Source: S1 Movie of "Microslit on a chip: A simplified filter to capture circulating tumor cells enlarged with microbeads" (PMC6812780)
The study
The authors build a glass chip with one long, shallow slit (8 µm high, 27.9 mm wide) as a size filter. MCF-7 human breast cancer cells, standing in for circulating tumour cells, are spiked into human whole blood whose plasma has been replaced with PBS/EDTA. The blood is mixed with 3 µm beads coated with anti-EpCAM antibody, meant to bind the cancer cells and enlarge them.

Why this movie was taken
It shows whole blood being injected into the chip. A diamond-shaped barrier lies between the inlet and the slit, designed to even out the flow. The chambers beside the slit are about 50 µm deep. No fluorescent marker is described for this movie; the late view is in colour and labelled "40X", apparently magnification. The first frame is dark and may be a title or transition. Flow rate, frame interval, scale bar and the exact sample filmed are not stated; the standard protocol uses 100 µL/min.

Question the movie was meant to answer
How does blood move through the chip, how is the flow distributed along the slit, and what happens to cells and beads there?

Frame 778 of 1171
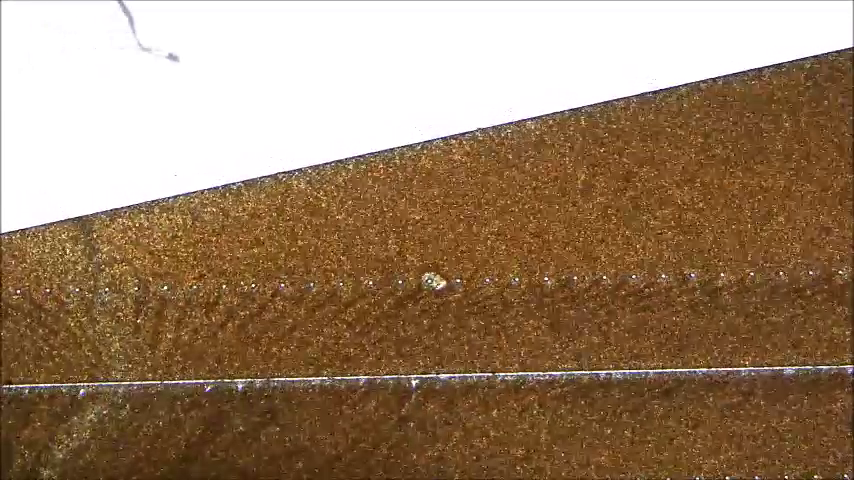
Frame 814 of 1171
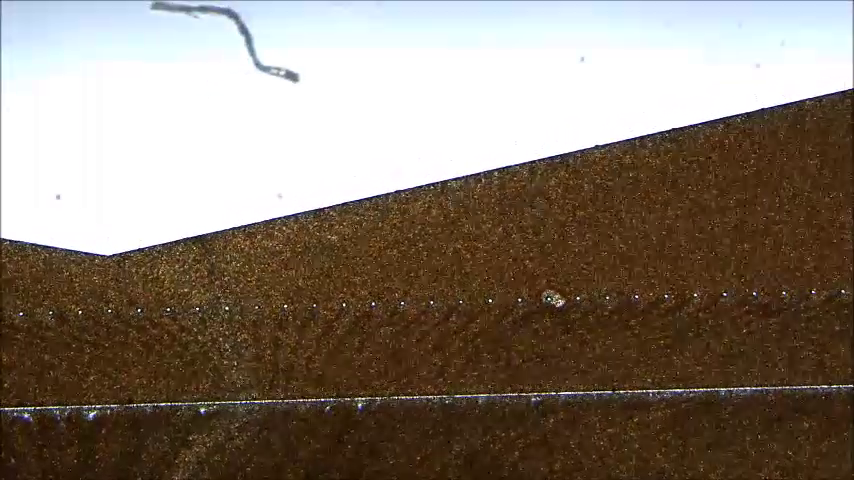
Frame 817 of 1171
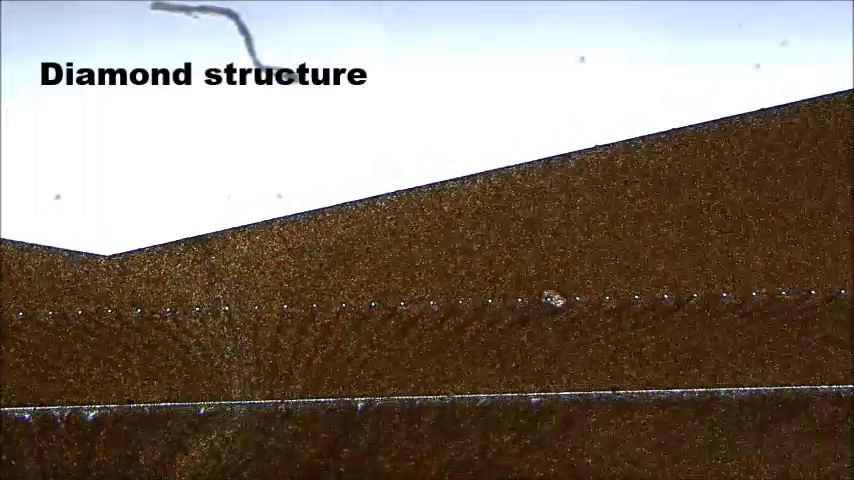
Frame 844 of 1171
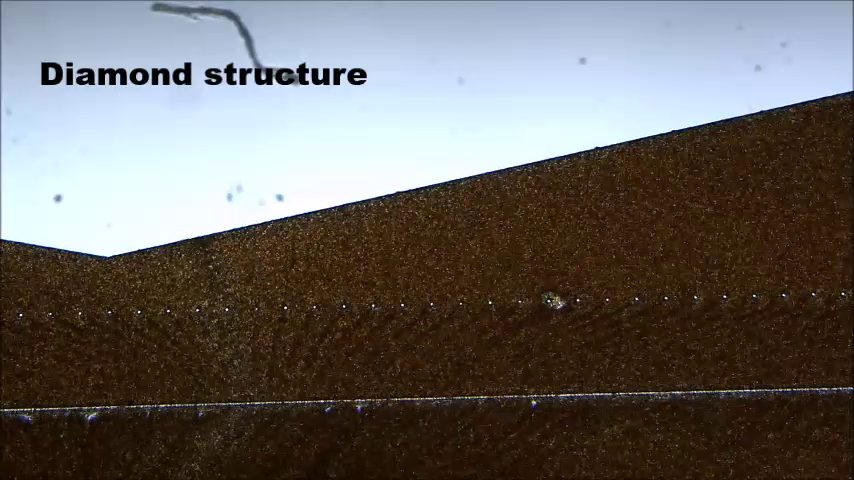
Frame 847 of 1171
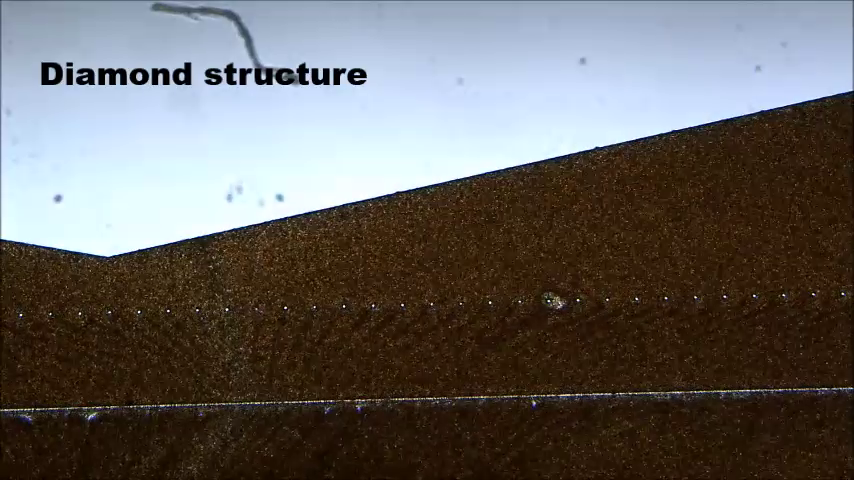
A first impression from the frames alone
The two blood streams meet off the tip, and the seam kinks at the slit. The pale seam stays well to one side of the tip. It crosses the inlet side nearly perpendicular to the slit, then slants back toward the tip's side beyond it. Post wakes lean toward it from both arms, so it marks where the streams meet. Its offset suggests that one arm pushes farther than the other. The kink suggests that the outlet chamber draws along a different axis, toward the side the seam has left. Unequal inlet resistance, partial clogging of one arm or asymmetric mounting are inferences.

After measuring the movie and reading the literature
Kinked blood seam points to a patchy slit
In one filmed filter chip, two blood streams meet off-centre and the line where they meet bends at the slit, apparently because stretches of the slit resist flow more than others; clogging is the likely but untested reason.

Limits first. This is one seam in one chip, filmed for seconds. The tests that would settle its cause (filming from first filling, reversing flow, restricting an arm) cannot be run on this movie, and a retest in a second clip was only suggestive.

Blood splits around a diamond and rejoins before a long shallow slit. The first reader saw a pale seam off the diamond tip that kinks at the slit, and suspected that one arm pushes farther. The seam is real. Averaging 31 frames makes it plain. Over 45 frames it stays 131 +/- 3 pixels right of the tip and pans with the chip. Cells drift toward it from both sides and its slope follows the flow, so it is where the streams meet. It is paler mainly in green and blue, as fewer red cells would make it; a cell-poor layer after a confluence is known. The offset is under 2% of the slit's width, on my estimated scale.

The kink has a different reading from the first one. Sideways flow reverses right of the tip above the slit but slightly left of it below, so all streamlines between bend. In a simple model of the chip, unequal arms move both points together at design resistance; a more resistant stretch to the left separates them, about as seen. Flow through the slit left of the seam is two to three times weaker than at the seam. Where flow drops, the inferred pressure drop generally rises, which equal resistance would not give: 12 of 16 steps between non-overlapping windows, in both time halves.

The evidence is uneven. Away from the seam 8 of 9 steps agree, near it only 4 of 7. In the 10X clip 6 to 8 of 11 agree, with p between 0.015 and 0.08 depending on window placement; my earlier stronger figure there came from overlapping windows and is withdrawn. Unequal arms may still contribute, particularly if the whole slit is far more resistant than designed.

Clogging is a plausible cause, untested at the seam. The 40X clip shows bead-like particles and packed cells filling stretches, with blood curving through gaps, but its position is unknown and deposit brightness did not predict flow. A fabrication fault of the bonded boss and dent would act alike, though measured depth varies little.

All figures and supplements were viewed; none maps flow along the slit, and the text says the chip was designed for uniform flow. Clogs redirecting flow are known. What remains new is modest: reading slit resistance from the bend.

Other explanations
1. Unequal arms as main cause (~20%; contribution likely possible). For: shifts the seam. Against: at design slit resistance both reversals move together and no local 2-3x flow drop appears. With ~16x design resistance they partly split (+0.58/+0.28; with outlet shift +0.23/-0.07), so not excluded. 
2. Outlet on another axis (~5% as main cause). The first reader was right that below the slit flow heads toward the tip's side: the outlet is on the midline in Fig 3A. But moving it 0.3 mm shifts both reversals the same way. 
3. Uneven slit from fabrication: S1 Fig shows the slit is formed by a boss bonded over a dent, so depth error or misalignment could change resistance. This is a rival to clogging, not to uneven resistance (~20%). Against: depth SD 0.12 um, n=50, and a wafer misalignment should vary smoothly rather than in sub-millimetre patches (inference). 
4. Off-centre inlet (<5%): 0.3 mm gives 0.04 mm. 
5. Optical artefact (<2%): seam pans with the chip. 
6. Pallor from slow or reoriented cells or trapped buffer rather than fewer cells (~25%). For: slow at the wall end. Against: pallor persists below the slit, where flow is faster. 
7. Velocities biased by depth (would distort all sizes): cannot be ruled out, but the streak angles, measured independently, give the same two reversal points (252 and 75).

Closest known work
Nearest for the cause: PMC6102238 (passages opened). Same: clogs along a filter thin the stream tubes feeding blocked pores and widen those to free ones. Differs: ten discrete nanoslits, colloids, no blood, no meeting seam. 
Nearest for the seam: PMC6941945 (passages opened), which cites a cell-depleted layer in the channel centre after a Y confluence. Differs: narrow channels, no slit or kink. 
PMC9803713 (searched for five terms, no match): clogging in parallel tapered channels. 
PMC6190189, PMC8370995, PMC4873827: search openings only. 
Left as new: only the use of the bend, and of two oppositely displaced reversal points, to read uneven slit resistance in blood. It is a consequence of known flow physics, shown in one chip.

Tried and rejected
Model: arm imbalance, inlet or outlet shift alone do not split the reversals oppositely. Deposit brightness versus flow: rim bands at 4X rho -0.19 p 0.3, at 10X -0.22 p 0.3; a band above the slit at 4X correlates positively (0.49, p 0.005), unexplained. Undetrended 4X flow versus drop: within shift null. 10X r=-0.83: withdrawn after non-overlapping retest. Below-slit velocity at 40X: window out of range, no result. Absolute speed not claimed: frame interval, scale and depth weighting unknown. Normal speeds above and below the slit differ up to ~2x at left, so resistance contrast (about 3-5x, a check, baseline assumed) is indicative only.

